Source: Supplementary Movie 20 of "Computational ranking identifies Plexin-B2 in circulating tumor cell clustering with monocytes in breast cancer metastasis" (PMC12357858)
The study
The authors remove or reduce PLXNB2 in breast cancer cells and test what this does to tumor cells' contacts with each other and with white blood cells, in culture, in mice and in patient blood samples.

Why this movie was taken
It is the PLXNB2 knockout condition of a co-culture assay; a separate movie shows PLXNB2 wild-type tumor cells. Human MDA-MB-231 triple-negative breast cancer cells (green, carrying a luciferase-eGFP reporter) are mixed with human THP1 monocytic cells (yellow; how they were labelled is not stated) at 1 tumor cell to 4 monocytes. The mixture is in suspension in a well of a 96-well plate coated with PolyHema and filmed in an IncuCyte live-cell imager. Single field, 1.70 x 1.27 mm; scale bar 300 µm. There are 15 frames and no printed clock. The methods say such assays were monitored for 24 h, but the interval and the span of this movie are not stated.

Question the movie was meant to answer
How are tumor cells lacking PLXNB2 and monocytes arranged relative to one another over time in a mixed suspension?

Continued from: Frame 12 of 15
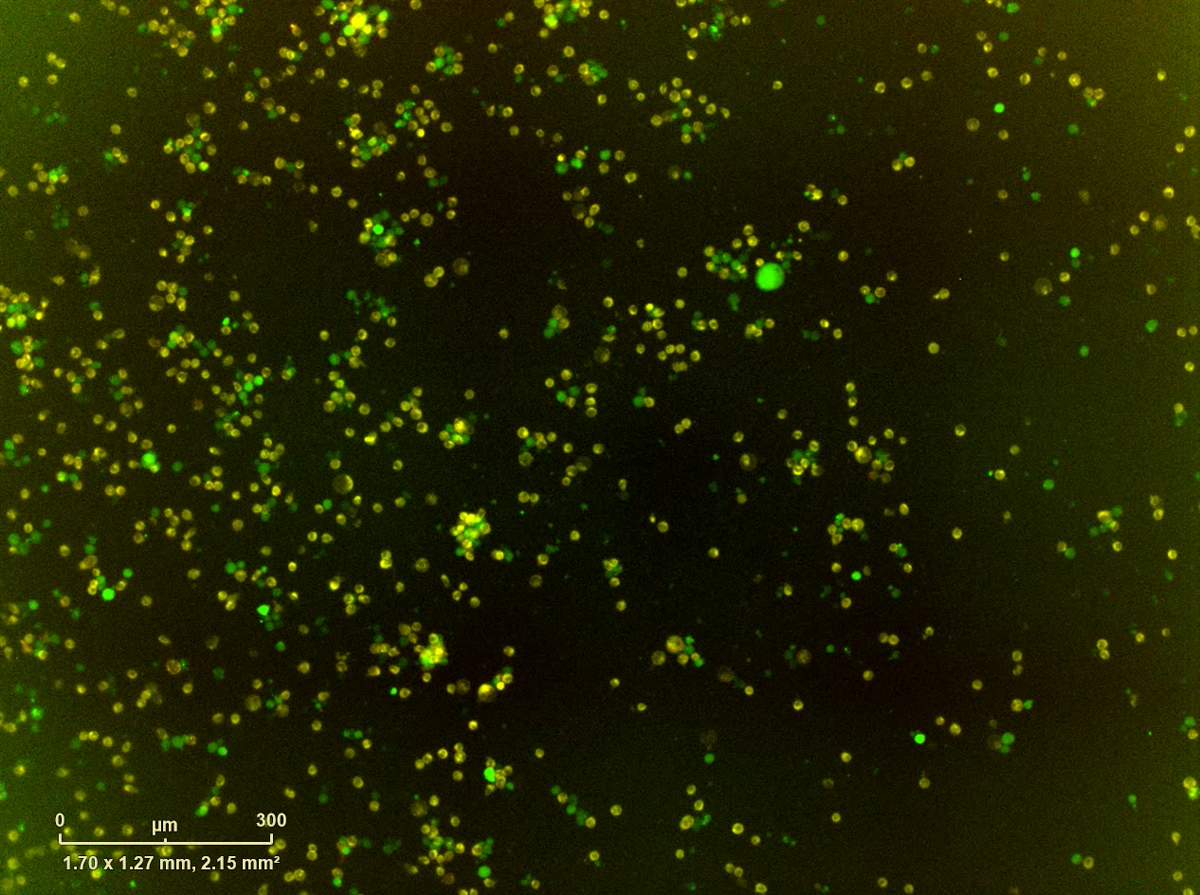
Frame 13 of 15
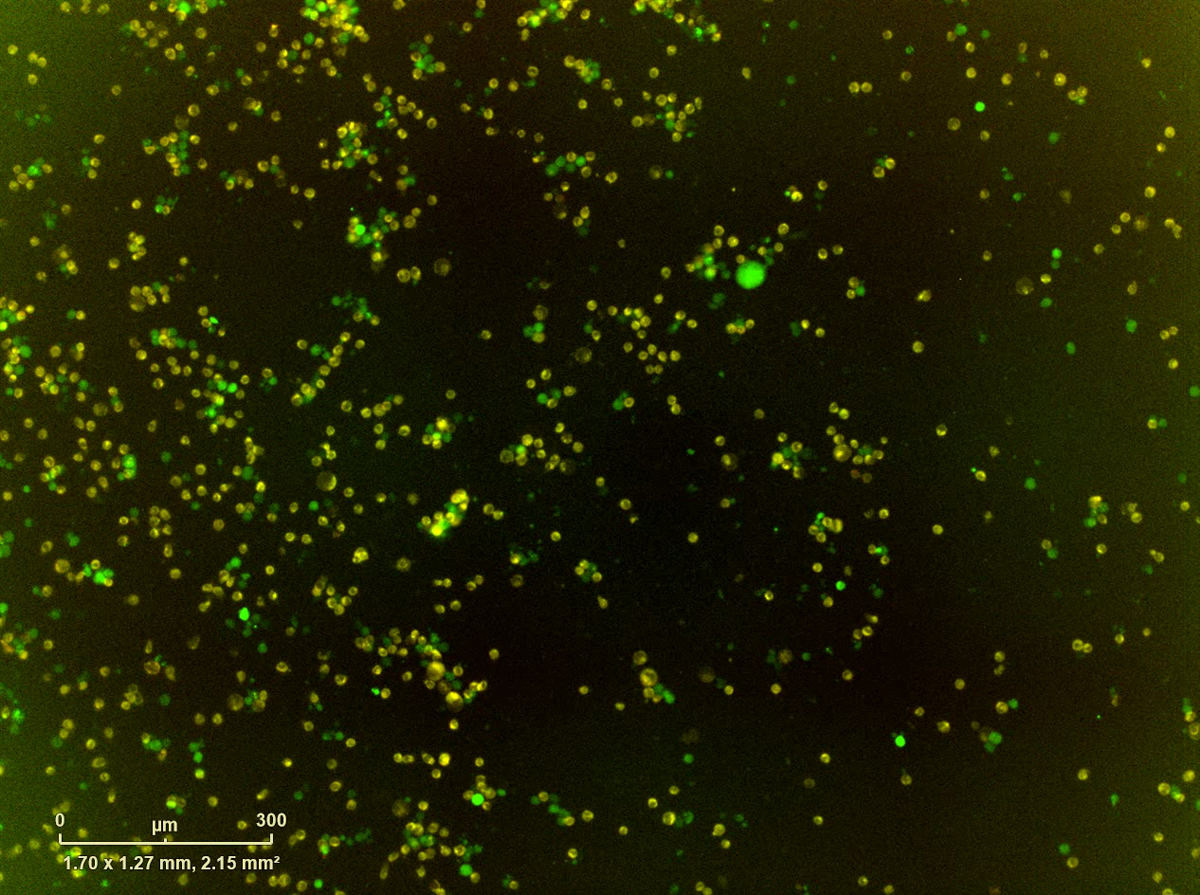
The mixed aggregates stay bound but keep changing shape, so the compaction in frame 12 was not a one-way tightening. The roughly dozen-cell clump lengthens slightly, from about 75 to 85 µm, and narrows, with tumor cells still between monocytes gathered at its ends. It probably rolls or tilts into a new projection while cells slide past one another, as flexible contacts would allow.

The first large-monocyte group opens from a tight, overlapping cluster into a loose string that now nearly reaches the second group. That opening weakens any claim of active contraction; these groups again lie close without clearly fusing.

Elsewhere, scattered monocytes line up beside a few tumor cells in a short mixed chain, and neighboring tumor-cell patches draw closer. Apart from a uniform offset of the whole picture, most cells stay nearly in place, so these rearrangements are local to the groups. PLXNB2-null tumor cells probably retain residual, remodelable adhesion to monocytes, while many monocytes remain free.

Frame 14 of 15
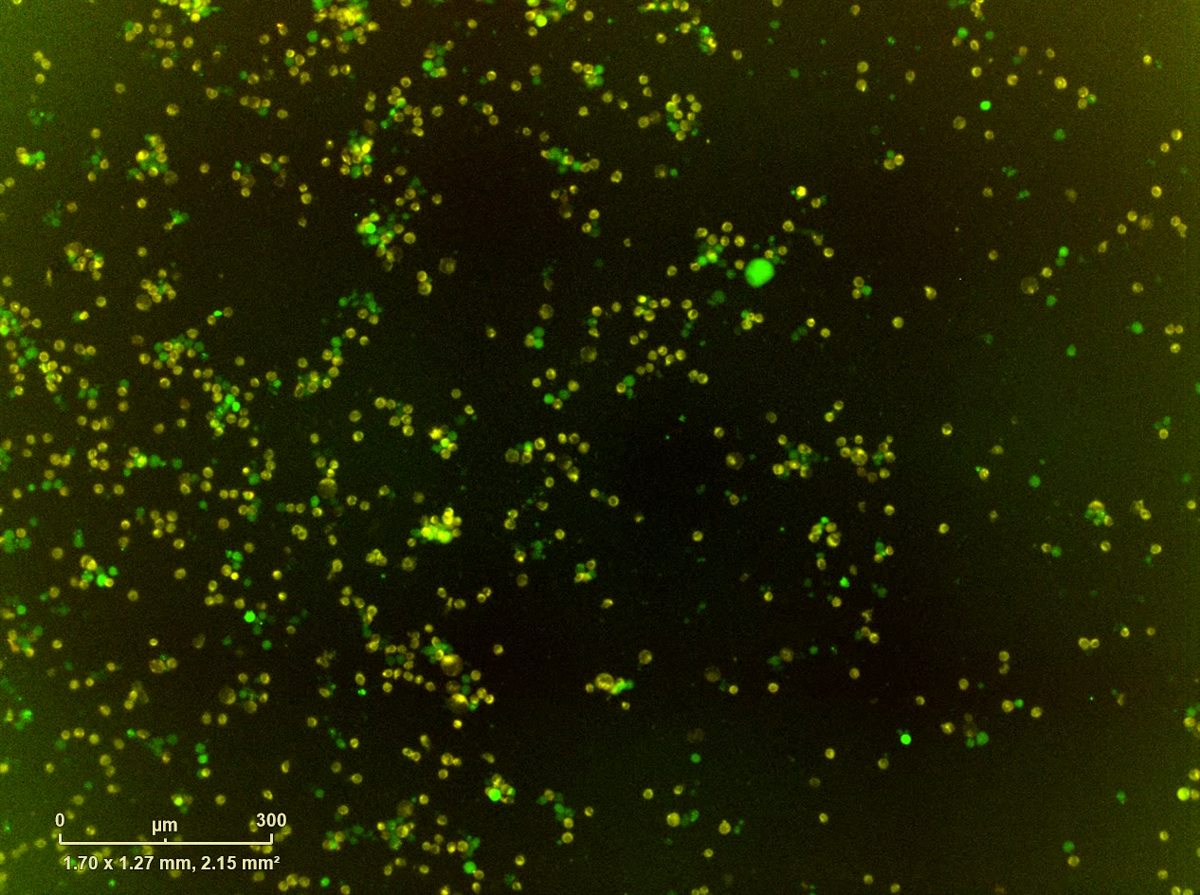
Mixed aggregates remain bound while their cells keep rearranging. The roughly dozen-cell clump keeps much the same size, about 70-85 µm long, but becomes slightly broader as its monocytes and tumor cells again overlap. Such small changes fit cells pivoting or the clump tipping in depth, although weak contraction cannot be excluded.

In the lower middle, a large monocyte travels about 70 µm with tumor cells still against it. Most nearby cells stay in place, and a monocyte that had been close to it is left behind, so this tumor-monocyte contact probably reflects adhesion, whereas that neighbor was merely close. Monocytes also sit closely around the bright tumor cell near the lower edge, as they have through its travel since frame 9, so that group too is probably bound.

A curved mixed chain persists, yet many monocytes remain free. PLXNB2-null tumor cells thus probably retain selective, flexible binding through other receptors; only the wild-type comparison can show whether it is weakened.

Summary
PolyHema denies both cell types a substrate, so PLXNB2-null tumor cells and THP1 monocytes can form lasting groups only by meeting and binding one another. Times are frame numbers because the interval is not stated; frame 15 repeats frame 14. At frame 1 most cells were single and rounded. By frame 5 about twice as many had come into view, probably by settling and drift rather than division, and small mixed groups had appeared. After that the area covered by cells stayed nearly constant, while the share lying in patches larger than about five cells rose from about 19% (frame 5) to 34% (frame 10) and 42% (frame 14). Cells were therefore gathering, not merely accumulating. Most cells hardly moved between frames, yet some mixed groups travelled 40-80 µm with their members, which suggests adhesion, and a loose line of cells became a compact clump of about a dozen that then changed shape but persisted. Other monocyte neighbors separated, so proximity was often only crowding, and many monocytes remained single or loosely grouped. The receptors holding the clusters are not shown.

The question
The movie answers how the cells are arranged. PLXNB2-null tumor cells and monocytes begin dispersed (frame 1), form small loose groups (frames 3-5), then gather into scattered compact mixed clusters (frames 10-14), often with tumor cells grouped together and monocytes at their edges. They do not merge into one large aggregate. Tumor-cell PLXNB2 is therefore not strictly required for mixed clustering, assuming the knockout is complete.

In the wild-type movie (Supplementary Movie 19), cells gather into branching mixed aggregates of hundreds by frame 10, and about 87% of the cell-covered area lies in patches larger than five cells by frame 14. That field starts with similar coverage but ends with more than twice as much, so encounters are more frequent. Where local coverage is similar (15-20% of the area), the gap narrows but remains, about 70% against 55%. A second wild-type and knockout pair with control siRNA (Movies 23 and 25) differs the same way. Losing PLXNB2 thus probably weakens clustering, but with one field each, unequal density and overlap in projection, its size is uncertain.

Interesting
Several unusually large monocytes, roughly twice the usual diameter, carry tumor cells (frames 5, 10, 12 and 14), while others as large stay bare. They could be differentiated or polyploid cells with more adhesion receptors, or simply larger targets. Confidence that size matters is low. Sorting THP1 cells by size, staining DNA, CD11b and CD14, and measuring binding per surface area would test this.

Tumor cells often pack together with monocytes outside them (frames 7-12). Tumor-tumor contacts may be stronger than mixed ones, or tumor cells may simply have clustered first. Elsewhere MDA-MB-231 clusters form through hyaluronan and CD44, and in that study tumor-cell hyaluronan also recruits immune cells (PMC12881594). Yet a tight monocyte cluster at the field edge, present by frame 3, persists and later holds tumor cells, so monocytes can also hold one another. Confidence is low to moderate. Confocal imaging, detachment-force measurements, hyaluronidase and integrin blocking could distinguish these.

In the dense clump, the two signals overlap strongly (frames 12 and 14). Stacking is most likely, but monocytes could be taking up tumor-cell membrane or whole cells. Confidence in uptake is low. Confocal sectioning, a pH-sensitive tumor label and cytochalasin D treatment would test it.

